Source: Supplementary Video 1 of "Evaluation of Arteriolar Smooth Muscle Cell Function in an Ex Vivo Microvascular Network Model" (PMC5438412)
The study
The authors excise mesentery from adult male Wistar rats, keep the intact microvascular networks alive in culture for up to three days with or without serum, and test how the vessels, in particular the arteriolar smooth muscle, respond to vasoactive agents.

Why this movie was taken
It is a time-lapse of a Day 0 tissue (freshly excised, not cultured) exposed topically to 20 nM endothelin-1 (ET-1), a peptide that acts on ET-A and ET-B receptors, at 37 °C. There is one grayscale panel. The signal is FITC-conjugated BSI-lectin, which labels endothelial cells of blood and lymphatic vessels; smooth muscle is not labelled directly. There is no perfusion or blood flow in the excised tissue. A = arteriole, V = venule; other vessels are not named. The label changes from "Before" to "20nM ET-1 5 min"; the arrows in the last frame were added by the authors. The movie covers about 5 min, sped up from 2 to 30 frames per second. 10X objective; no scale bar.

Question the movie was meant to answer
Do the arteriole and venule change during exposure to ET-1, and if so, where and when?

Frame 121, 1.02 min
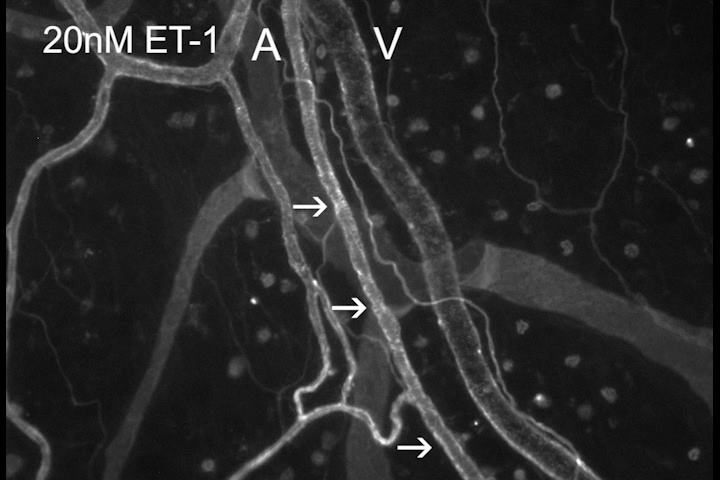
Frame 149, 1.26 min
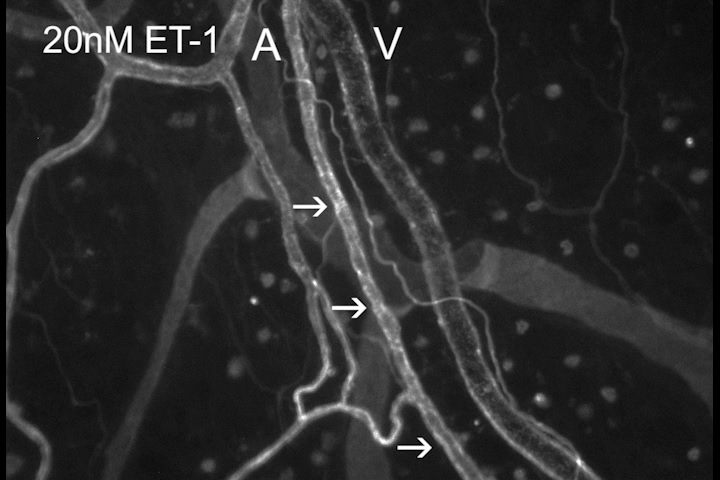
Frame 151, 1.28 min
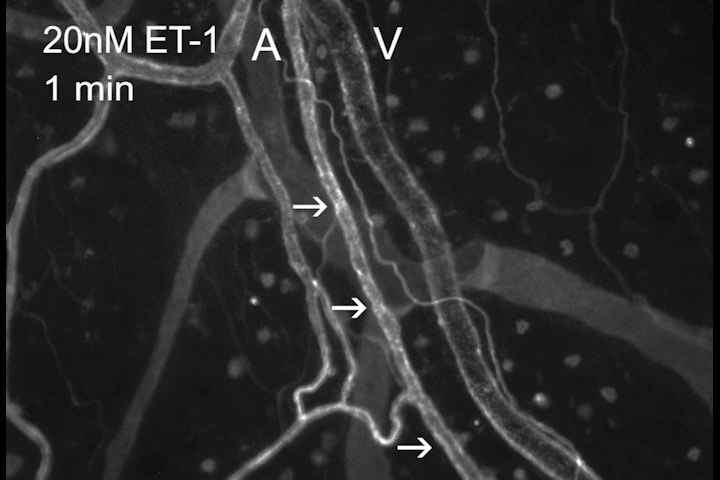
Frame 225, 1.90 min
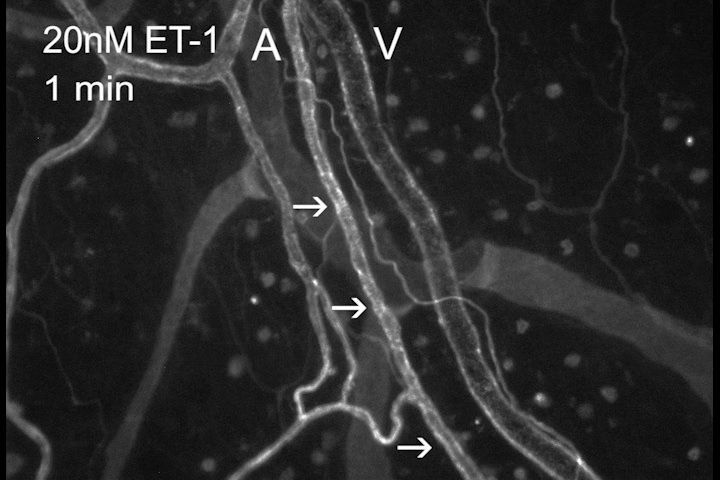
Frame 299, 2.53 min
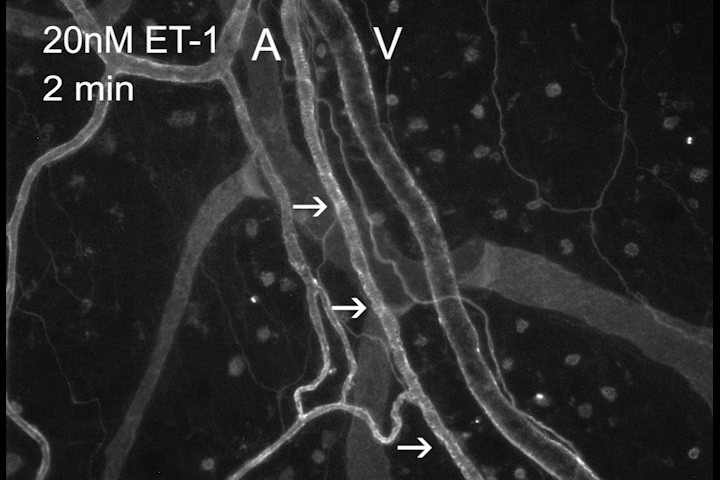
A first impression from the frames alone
The arteriole and its paired venule are recruited in opposite spatial orders. By the sequence in the notes, the arteriole narrows first around the upper and middle arrows and last at the lowest arrow (mainly 1.3-2.8 min). The venule starts between the levels of the middle and lowest arrows and only then narrows toward the upper arrow. The vessels lie side by side in one bath, so a single front of ET-1 arriving from one end should recruit both in the same order. The reversed order argues against peptide arrival alone. It probably points to properties of each wall, such as local receptor number, muscle coverage or spread of activation between muscle cells. A focus tilt could still bias the apparent onset times.

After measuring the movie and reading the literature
Vein narrows in a sweep, artery nearly together
In one piece of rat mesentery given endothelin-1, the small artery began to narrow almost at once along its length but finished late at its lower end, while the vein beside it began later in a sweep from bottom to top, so the claimed opposite order is mostly a difference in speed and not in starting order.

The claim was that the arteriole narrows from the upper and middle arrows down to the lowest, and its venule in the reverse order. No tracer, muscle stain or second ET-1 tissue exists, so cause cannot be tested, and the count is one tissue with one vessel pair.

Pooled over y 200-460 the signs are indeed opposite (arteriole +0.73, venule -0.84 for 10% onset), whatever edge threshold I used. But this did not survive closer tests. A fit of true start time gives no arteriole order there (rho -0.06), while the rate constant does change (+0.76). Only 4 of 14 windows show opposite onset order; in y 125-215 both vessels go lower-first, and where the arteriole lags most (y 350-440) the venule has no order. Neighbouring levels are not independent, and a null that allows for this leaves p values near 0.04.

What is solid is simpler. The arteriole reaches 10% narrowing within frames 57-82 at 40 of 40 levels, then differs in speed: half-narrowing comes at 79-98 between the upper and middle arrows and 149-227 at the lowest. The venule starts later and in a sweep, about 67-82 low in the field to 118 at y 132, with no trend in speed, although it turns back at the top. The arteriole leads at 33 of 35 matched levels at onset and 28 of 35 at half-narrowing; the venule leads at 6, all low in the field. Focus loss at lower right would act against the venule sweep but could add to the slow arteriole end.

Does this argue against peptide arrival? Only in part. A front from lower centre was not considered, and it predicts the early middle arteriole and early lower venule. One shared front with a fixed lag per vessel fits worse than separate courses (median error 6 against 2 frames), yet the gain is small for half-times. Wall differences in sensitivity or muscle are plausible, since Fig 4 shows dense arteriolar and weak venular alpha-SMA in other tissue, but not shown.

The KCl movie cannot test order: narrowing precedes focus.

The paper reports before/after constriction (Figs 1, 8), negligible sham responses (Supplementary Fig 2), and notes uneven magnitude along arterioles with a guess at local muscle structure, asking for study of spatial responses. It does not report timing. Ordered constriction along mesenteric arteries is known. I judge this a real but modest timing difference and the opposite-order headline mainly a rate effect.

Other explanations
1. Arrival of ET-1 from lower centre plus vessel-specific lag. FOR: earliest levels (arteriole y about 296, venule about y 350-430) lie in the same part of the field; both lower-first over y 130-300; start-time fits for the arteriole over y 100-460 are also lower-first (rho -0.49). AGAINST: shared-front fit errors; very different slopes in the two vessels. No tracer. As sole cause about 0.3; as contributor likely. The first reader ruled out only a front from one end.
2. Cell-to-cell spread along the venule. FOR: graded start times with no trend in rate. AGAINST: about 15 px/s against 158 micrometres/s calcium spread in rat mesenteric artery (PMC6169741; pixel scale not given); order turns back at the top. About 0.1.
3. Focus, drift or edge artefact. FOR: focus sawtooth, stronger loss at lower right, lymphatic beside the slow stretch. AGAINST: signs hold for 30% and 70% edges and two bin lengths; wrong sign for the venule. About 0.05 for the venule sweep, about 0.2 as contributor to the slow arteriole end.
4. One vessel pulling the other. FOR: lower venule narrows by its left wall only. AGAINST: both walls move in higher up. About 0.05.

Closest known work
Nearest opened: PMC5438412 (source), same movie: uneven magnitude along arterioles, venule constriction to ET-1. Left as new: timing only (near-simultaneous arteriole start with slow segments; graded venule sweep) in one tissue.
PMC6169741 (passages opened): constriction and calcium spreading along rat mesenteric arteries at 158 micrometres/s after local KCl; no venule, no bath peptide.
PMC4655834 (passages opened): ureteric arterioles and venules constrict to vasopressin; no spatial order in passages read.
PMC10771846 (passages opened): brain venular smooth muscle as a separate SMA-negative class; no order.
Abstract only: PMC6221078 (conduction in rat mesenteric arteries), PMC5166522 (vasa recta pericytes).
Nine keyword searches of titles and abstracts found no paired arteriole-venule recruitment order under ET-1; absence is weak evidence.

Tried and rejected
Unlabelled left vessels as arrival markers: widths mostly within a few per cent, no usable onset, one tracking failure. Unbounded radial fits gave negative slopes for t10 and t50; refitted with positive slopes. A planar front fitted about as badly as the radial one. Dropped levels: arteriole y 350 (one wall tracked), venule y 40 (edge jump). Start-time fits at arteriole y 317-328 and y 414-457 are not trusted (rate constant ran up towards or to its limit). KCl venule peaks too noisy. My earlier wording, opposite order in the lower part, was narrowed after a check.

